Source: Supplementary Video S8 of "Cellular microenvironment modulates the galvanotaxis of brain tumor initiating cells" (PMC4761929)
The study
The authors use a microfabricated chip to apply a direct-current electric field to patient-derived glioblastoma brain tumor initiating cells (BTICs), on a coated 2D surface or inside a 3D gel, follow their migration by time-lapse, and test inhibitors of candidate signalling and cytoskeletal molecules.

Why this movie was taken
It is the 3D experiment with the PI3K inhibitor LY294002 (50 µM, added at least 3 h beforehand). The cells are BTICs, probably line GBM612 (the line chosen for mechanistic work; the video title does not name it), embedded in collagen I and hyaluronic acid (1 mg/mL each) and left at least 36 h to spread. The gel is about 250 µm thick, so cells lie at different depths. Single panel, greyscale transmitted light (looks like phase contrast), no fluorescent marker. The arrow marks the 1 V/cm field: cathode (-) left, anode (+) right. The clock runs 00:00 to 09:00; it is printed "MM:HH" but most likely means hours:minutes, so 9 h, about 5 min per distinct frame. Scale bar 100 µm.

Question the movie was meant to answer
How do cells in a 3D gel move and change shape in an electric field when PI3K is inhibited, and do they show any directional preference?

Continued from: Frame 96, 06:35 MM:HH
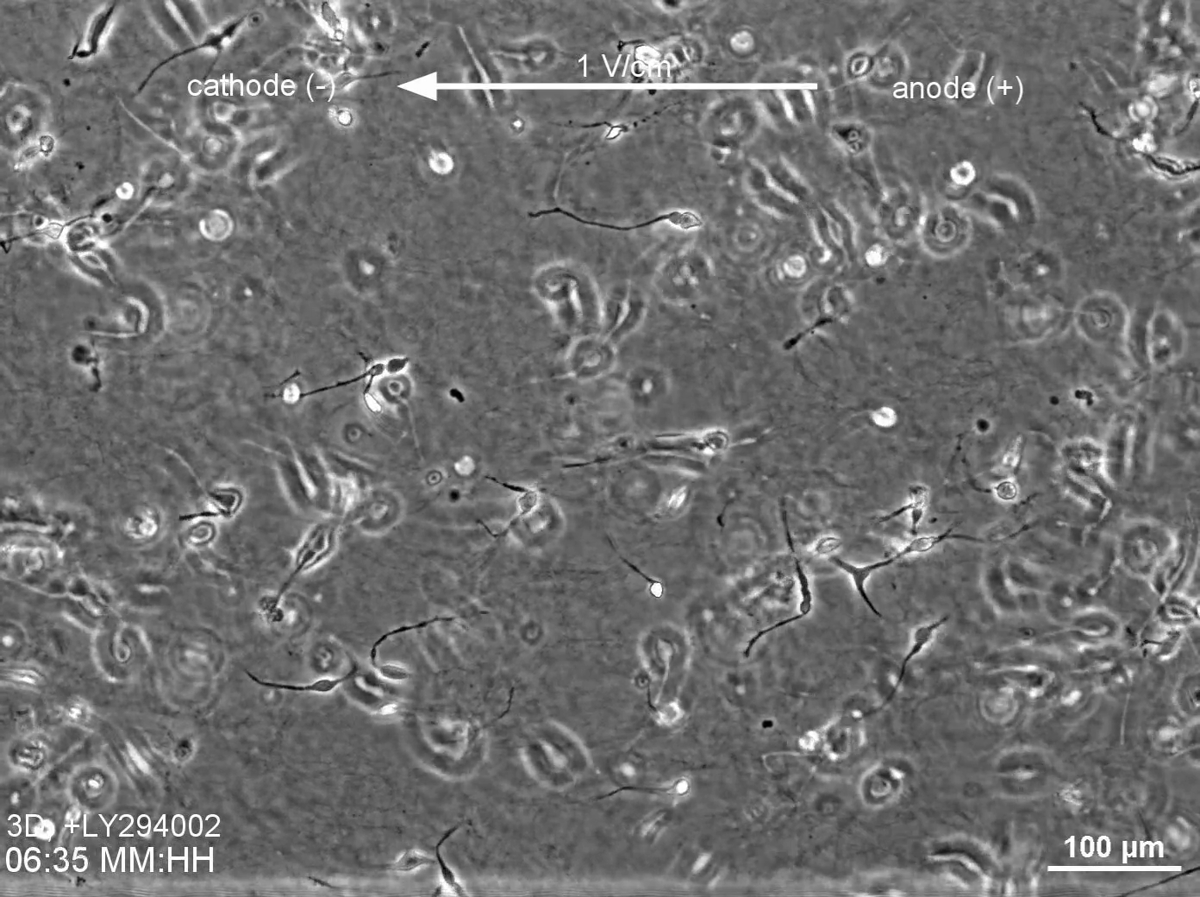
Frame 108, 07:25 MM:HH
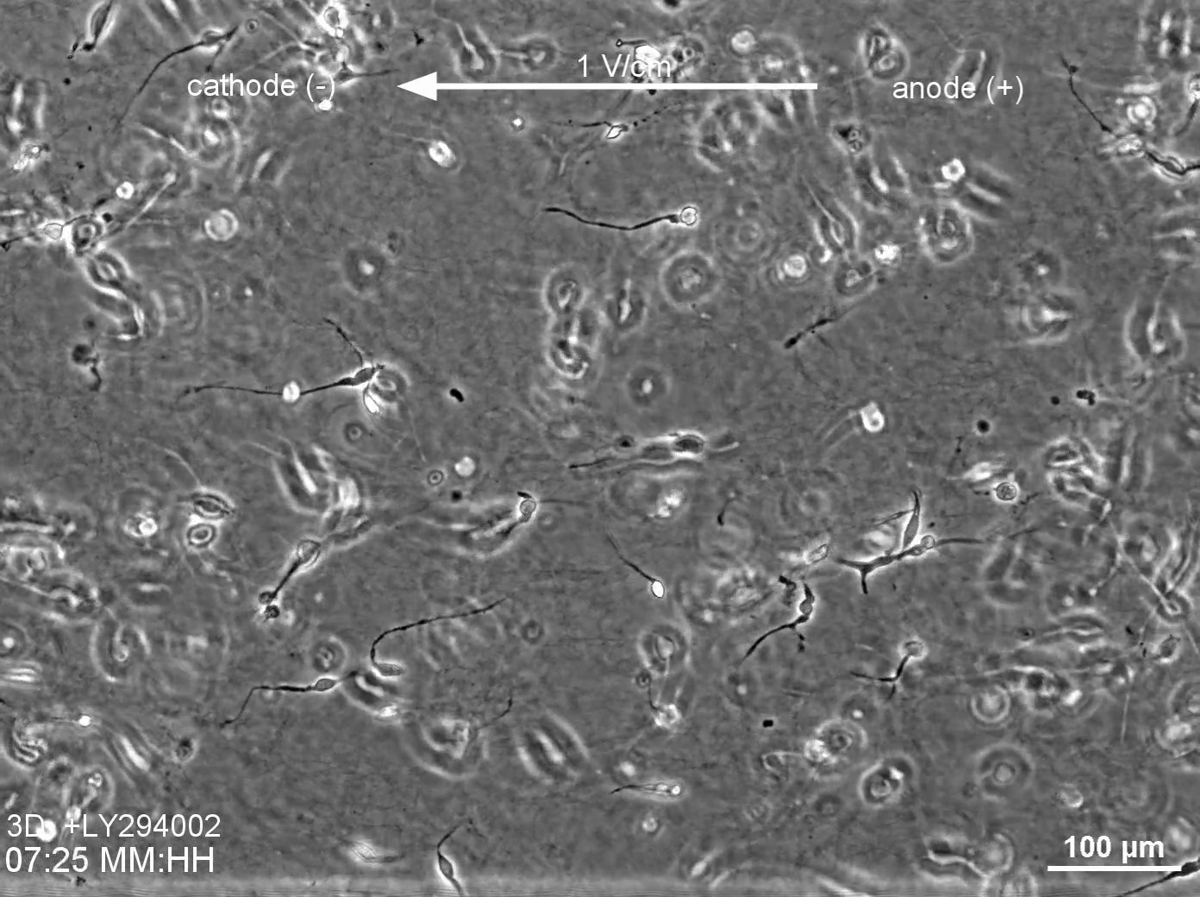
The drugged cells keep cycling between extending an arm and moving the soma into it. The long bipolar cell near the centre, which earlier pushed its front ahead of a stationary body, now slides its soma about 20 µm cathodally while the tip stays nearly fixed, as expected if an anchored front is used for pulling. The formerly three-armed cell drives its cathodal arm roughly 60 µm farther, past a rounded cell, and its soma follows by about 20 µm. A new branch growing across the field beside that soma probably belongs to an overlapping neighbour, whose short arm already crossed there.

The upper spindle cell instead loses its forked tip, shortens slightly and stays put with a rounded soma, so those exploratory branches gained no lasting traction. In the anodal cluster, one cell loses most of its roughly 60 µm upward arm between about 06:45 and 07:00; such rapid retraction suggests adhesion release under myosin tension.

A spindle below swaps a long oblique arm for a short cathode-side branch, yet a lower cell in the cathodal half extends its anodal process by about 20 µm and straightens it. Polarity remains mixed.

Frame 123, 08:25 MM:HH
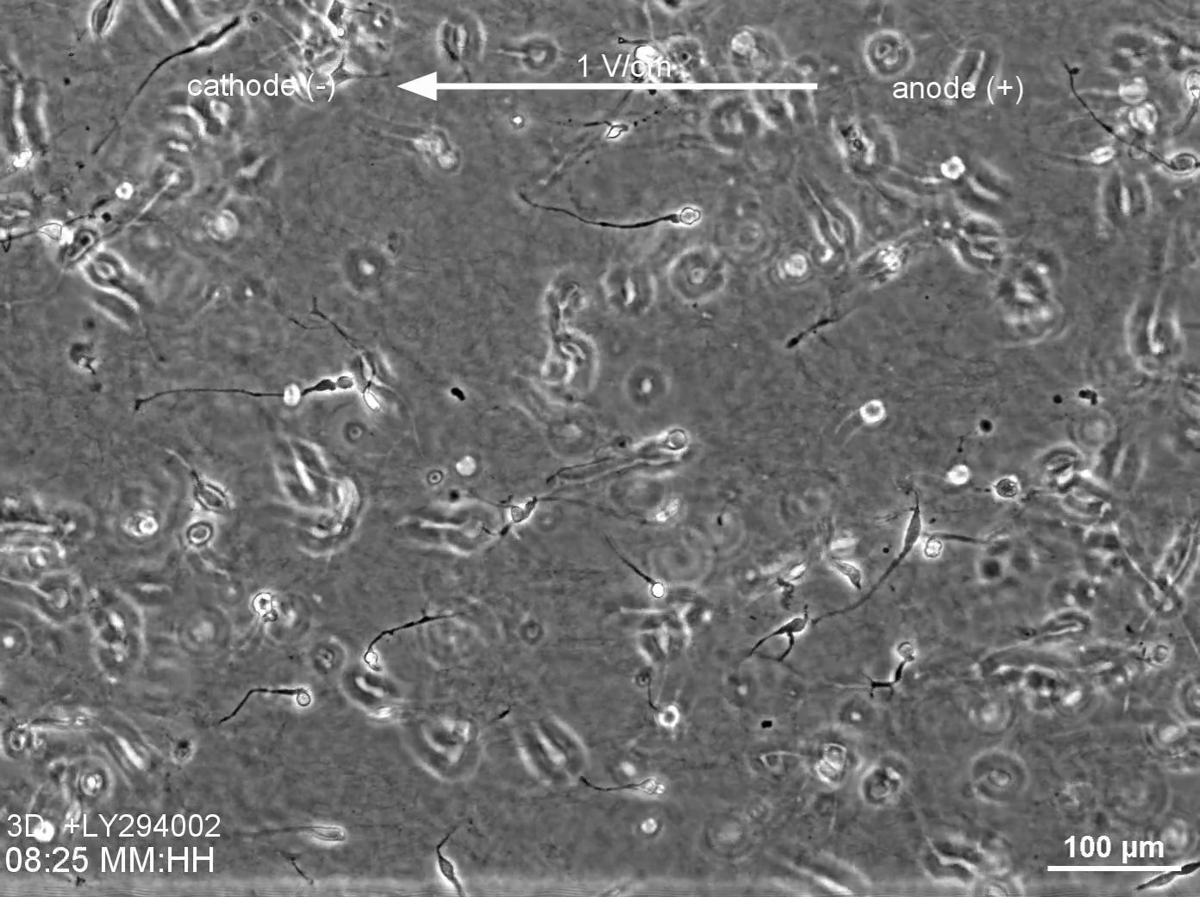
The drugged cells are still using both halves of their migration cycle, with forward travel often accompanied by rear withdrawal. The lower cathodal cell loses its anodal tail and slides its rounding soma about 20 µm cathodally while its front tip stays nearly fixed, consistent with myosin pulling against an anchored arm. A neighbour slides about 50 µm obliquely down its arm toward the cathode, then rounds up. The formerly three-armed cell extends its front another 40 µm and follows by about 20 µm; from about 07:50 its soma clears the branch growing across the field, which stays behind with the overlapping neighbour. The upper spindle extends about 20 µm without soma movement.

In the anodal cluster, the upright cell develops a roughly 100 µm oblique cathode-side process between about 07:55 and 08:20 as the branched cell beside it collapses its arms. Actin-driven growth is likely, perhaps along a fibre or the vacated path. A central rounded cell re-spreads toward both poles, and the recently lengthened anodal arm shortens by about 35 µm. Cathodal travel is prominent here, but steering remains unproven.

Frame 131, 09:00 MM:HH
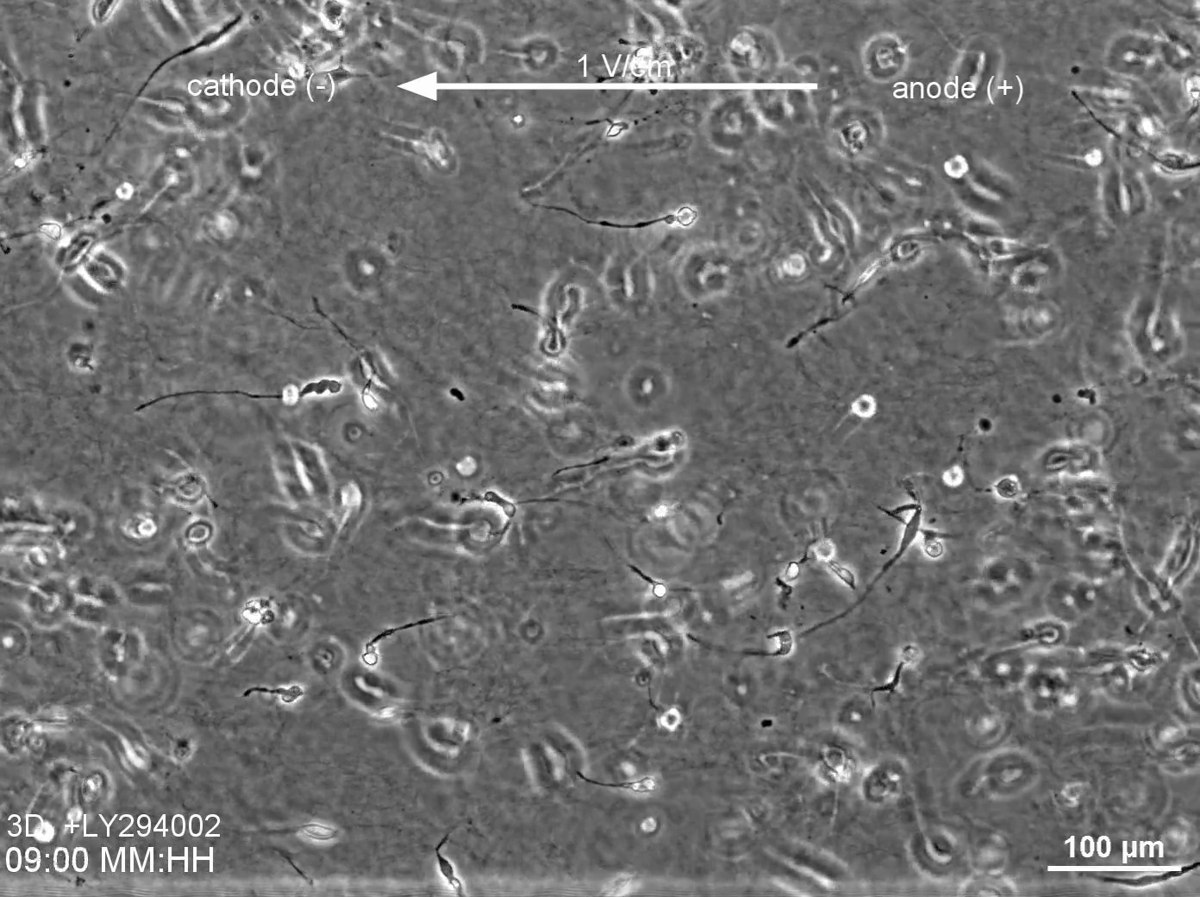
At nine hours, the drugged cells are still rebuilding polarity quickly, so LY294002 has not exhausted their protrusive machinery. In the anodal cluster, the lower cell withdraws its two short arms, compacts its soma, and from about 08:40 sends a roughly 70-80 µm process toward the cathode. Its upright neighbour keeps its long oblique arm and sprouts a cathode-side branch near its upper end. Probably retraction frees actin and membrane for a new front, although the field or a local fibre could set its direction.

Cathode-side arms are not always kept. The lower cathodal cell shortens its arm by about 20 µm while its soma advances only about 10 µm, so the previously fixed front has slipped. The cell below centre with an oblique arm barely moves; the thick base of the arm shortens by roughly 10 µm and leaves a faint thread in place, which may be partial withdrawal along a still-attached fibre.

The formerly three-armed cell advances about 10 µm behind a stationary tip, while the upper spindle barely moves. Motility clearly persists under PI3K inhibition, with cathodal examples, but population steering is not established.

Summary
Glioblastoma cells in a collagen–hyaluronic acid gel extend slender arms, anchor some of them and pull the soma after. Actin assembly probably drives the extension, and myosin tension the pulling and rear retraction. Both continued for nine hours in LY294002. At 00:00 arms pointed along and across the field. By 01:10 cells were growing and withdrawing them, and by 02:05 a rounded cell had re-spread.

The formerly three-armed cell shows the cycle best. Its soma stayed nearly still until about 03:05 while a cathodal arm formed, then advanced in steps, ending roughly 115 µm cathodally by 09:00. The upper spindle cell moved about 65 µm cathodally between 03:05 and 05:45, then kept growing its arm while its soma almost stalled. The central bipolar cell shifted about 70 µm, mostly after 03:05, and the lower-edge bipolar cell rounded, then travelled about 75 µm. One cell did the opposite: the bipolar, later star-shaped cell of the anodal cluster ended about 80 µm toward the anode. Others moved across the field, rounded up or stayed in place, and one upright cell near the cathodal edge collapsed by 04:00 and probably died.

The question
Cells exposed to LY294002 still elongate, branch, retract and migrate in 3D (00:00 against 03:05 to 09:00), and most of those followed drifted toward the cathode. Of 21 conspicuous cells, 15 ended more than 10 µm cathodally, 3 anodally and 3 near their start. Counting every well-matched moving feature over 25 min steps, arms included, 169 moves pointed to the cathode and 103 to the anode. In the companion 3D movie without inhibitor, the same count gave 217 against 65. So a cathodal bias appears to survive the drug but is weaker here, while the typical step of moving features is similar (about 11 µm). This compares one movie of each, moves of one cell are not independent, and neither has a no-field control, so the weakening could reflect density or chance. PI3K inhibition in the gel is not reported by anything in the movie. It would fit other accounts of this study: the cells prefer the anode on 2D surfaces and reverse to the cathode in 3D [PMC6441013], and PI3K inhibition lowered anodal migration without reducing motility [PMC9027426].

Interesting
1. The cell below centre kept a rounded soma and one cathode-side arm almost unmoved from about 01:10, with only slight arm shortening after 08:25, while others travelled. Weak traction or a nucleus blocked by narrow pores could hold it. I am confident of the stasis, not the cause. Nuclear labelling, traction imaging and gels of different pore size would test this.

2. The formerly three-armed cell slid its arm, then its soma, up to a nearly stationary rounded cell, and its soma is beaded into lobes in several frames from 05:35 to 09:00, alternating with a round shape. It may be squeezing its nucleus through a confined track, as in neuronal nucleokinesis. Confidence is moderate for the lobes, low for the cause. Nuclear and myosin reporters with 3D imaging would help.

3. From about 08:20 to 09:00 a process of roughly 100 µm appears to join the upright cell of the anodal cluster to the lower cell. Gliomas elsewhere form tumour microtubes that connect cells, but this could be overlap or guidance by a shared fibre. Confidence is low. Mosaic membrane labels, calcium imaging, connexin-43 staining and collagen reflection imaging could separate these.

